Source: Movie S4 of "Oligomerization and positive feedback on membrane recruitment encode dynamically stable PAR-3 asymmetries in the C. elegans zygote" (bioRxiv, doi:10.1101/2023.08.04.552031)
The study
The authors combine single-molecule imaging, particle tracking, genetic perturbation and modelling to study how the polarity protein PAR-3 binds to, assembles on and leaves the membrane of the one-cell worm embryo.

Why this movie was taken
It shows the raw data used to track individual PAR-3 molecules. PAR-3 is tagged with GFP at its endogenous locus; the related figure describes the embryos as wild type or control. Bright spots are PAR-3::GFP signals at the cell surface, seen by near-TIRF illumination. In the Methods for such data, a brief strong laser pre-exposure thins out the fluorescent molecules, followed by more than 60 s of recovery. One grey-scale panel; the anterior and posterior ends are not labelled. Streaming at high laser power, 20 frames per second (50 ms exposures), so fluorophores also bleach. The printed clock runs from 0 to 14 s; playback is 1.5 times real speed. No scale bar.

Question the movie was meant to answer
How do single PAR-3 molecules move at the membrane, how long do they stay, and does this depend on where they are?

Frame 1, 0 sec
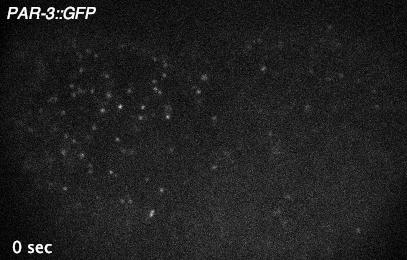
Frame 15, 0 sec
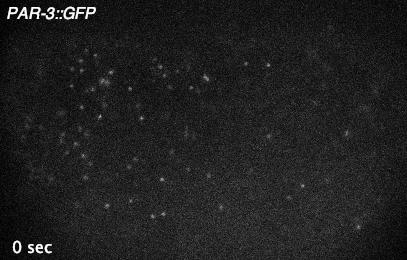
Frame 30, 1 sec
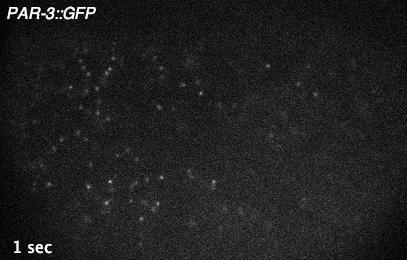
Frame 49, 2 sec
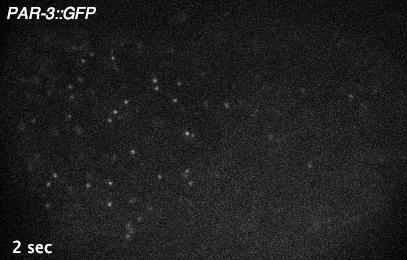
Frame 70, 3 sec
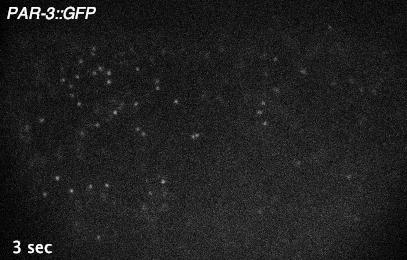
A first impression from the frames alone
Firm PAR-3 binding in the sparse half seems to return to the same two places after long empty gaps. Frames: the lateral place holds a spot in most sampled frames from about 9 to 43, looks empty for several seconds, then holds a bright spot again at about 108-130 within roughly 1% of cell length. The mid-width place holds a flickering spot at about 15-60, which the notes followed, and a bright, first blurred and then sharp spot appears within about 1% of cell length at about 91-94. A faint, broad signal is also near it in the first frames. The notes treat early and late visits as unrelated arrivals. The lateral gap is long for ordinary GFP blinking. Knowledge: PAR-1 opposes PAR-3 assembly in the posterior. Inference: a few protected sites, a dark oligomer that gains new labels, or a local lipid or cortical feature could support repeated binding. Only two places were picked out after viewing, so coincidence is a serious alternative.

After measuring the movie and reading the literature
Repeat visits by PAR-3 look like chance
In the sparse half of one worm embryo, PAR-3 spots stopped at almost the same point twice at one of the two claimed places; the other pair was about four pixels apart, and shuffled data give about as many close pairs, so special binding sites are not shown.

PAR-3 is a scaffold that gathers on the front membrane of the one-cell worm embryo; in the rear half most molecules bind briefly. The first reader saw two rear places where firm binding seemed to return after long empty gaps. If true, the rear membrane would hold protected sites, or hidden oligomers, that catch PAR-3 repeatedly.

One of the two places holds up. At the lateral place a spot stayed for frames 1-43, the place was dark for about 3 s, and another spot stayed for frames 104-129, 0.77 px from the first. At the mid-width place the second spot stopped 3.7 px from the first, several times the spread of either. "Within 1% of cell length" was too coarse.

How often does such a match happen by chance? I counted pairs of low-mobility rear-half tracks more than 1 s apart and compared them with jittered copies. My first count showed a large excess, caused by static bright pixels. With these removed, 1 pair lay within 1.5 px against 0.6 expected among 80 tracks, and 7 against 6.9 among 260 shorter tracks. The lateral pair stands out only among the 17 longest tracks (p 0.02); allowing for the cuts I tried, p is 0.095. Three planted returns would usually be found, one or two would not, so a rare site is not excluded.

Some results lean the other way. A mild excess appears within 8 px (p about 0.03): loose clustering, not return to a point. The dense half has excess close pairs (24 against 9.3), perhaps persistent oligomers, perhaps broken tracks. The par-1(RNAi) embryo has a weak excess (p 0.04). The one comparable control, the sparse half of Movie S5 control, has none (1 against 1.0).

Blinking of one molecule is unlikely: the two lateral spots moved in from different sides. A fixed blinking emitter near the embryo edge in Movie S5 returned within 0.2 px three times.

The passages read and ten figures viewed contain no revisit analysis. The nearest result is Figure 2I, front oligomers regaining label after bleaching. Figure 3G,H shows that small rear oligomers exist, which keeps a relabelled oligomer possible.

Conclusion: one near-coincidence in one embryo is real in the pixels; two special sites are not supported. Its cause is untested. That needs longer movies with refreshed label, a membrane marker, and a site named before looking.

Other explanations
1. Local capture site, or an unlabelled oligomer gaining a label, at the lateral place: about 15%. For: two moving spots stopped within 0.8 px; Fig 3G,H shows small posterior oligomers (mean size about 1.65, measured in par-1 mutants); the dense half shows excess returns (24/9.3, p 0.003; 17/7.3 with stricter removal of static pixels). Against: one case in 15 s; direct monomer binding to oligomers put at no more than 17%. The dense-half excess may include broken tracks. It is also seen in the S5 control left half (14/4.8, p 0.004), which Fig 5 suggests is oligomerization-defective protein (the movie legend says only transgenic PAR-3::GFP); if so, oligomers are not needed for it.
2. Blinking of one molecule: about 5%. Against: the second spot moved in. A fixed blinking emitter in S5 par-1 near the embryo edge returns within 0.2 px on three visits, but it shows dark gaps of seconds occur.
3. Static bright pixel or debris: about 2% here (signal near zero outside visits); it did cause the false excess in my first count.
4. Membrane fold or filopodium (PMC6679585): about 3%; untestable without a membrane marker.

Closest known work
PMC11383301 (source preprint, read through its DOI): Fig 2I, anterior oligomers persist and regain label after bleaching. Same: signal returns at one place after darkness. Differs: anterior, deliberate bleaching, dense label. What is left as new: nothing shown, only one unexplained posterior pair.
PMC10238861 (passages opened): single-molecule and cluster tracking of PAR-3 for flow coupling; no revisit analysis in the passages read.
PMC6679585 (passages opened): filopodia create apparent membrane microdomains in the zygote; an alternative cause of fixed bright places.
PMC7536177 (abstract only): other fluorophores blink in cycles of several seconds and cause overcounting.
PMC4169462 (abstract only): GFP photoswitching can mislead FRAP.

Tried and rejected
First return test: huge sparse-half excess (12/0.2), from static bright pixels such as (330,27) and (356,218); gone after median subtraction and removal of those sites. Close pairs at (382,52): signal never fell to zero between tracks (206+/-32 in frames 89-118). S5 par-1 (334,137): fixed blinking emitter near the embryo edge. An earlier power test at 2.5 px with a threshold of 5 (4 planted found 87%) was replaced by the sharper 1.5 px test. Failed dense-half drift registrations (33-80 px) were not used. Results against my reading that remain: 8 px excess in S4; S5 par-1 left half 37/23.1 within 5 px, p 0.004, and right half 35/18.6 within 8 px, p 0.002. These are many uncorrected tests, and a 12 px jitter also smooths real density gradients, so broad excesses are expected in part.

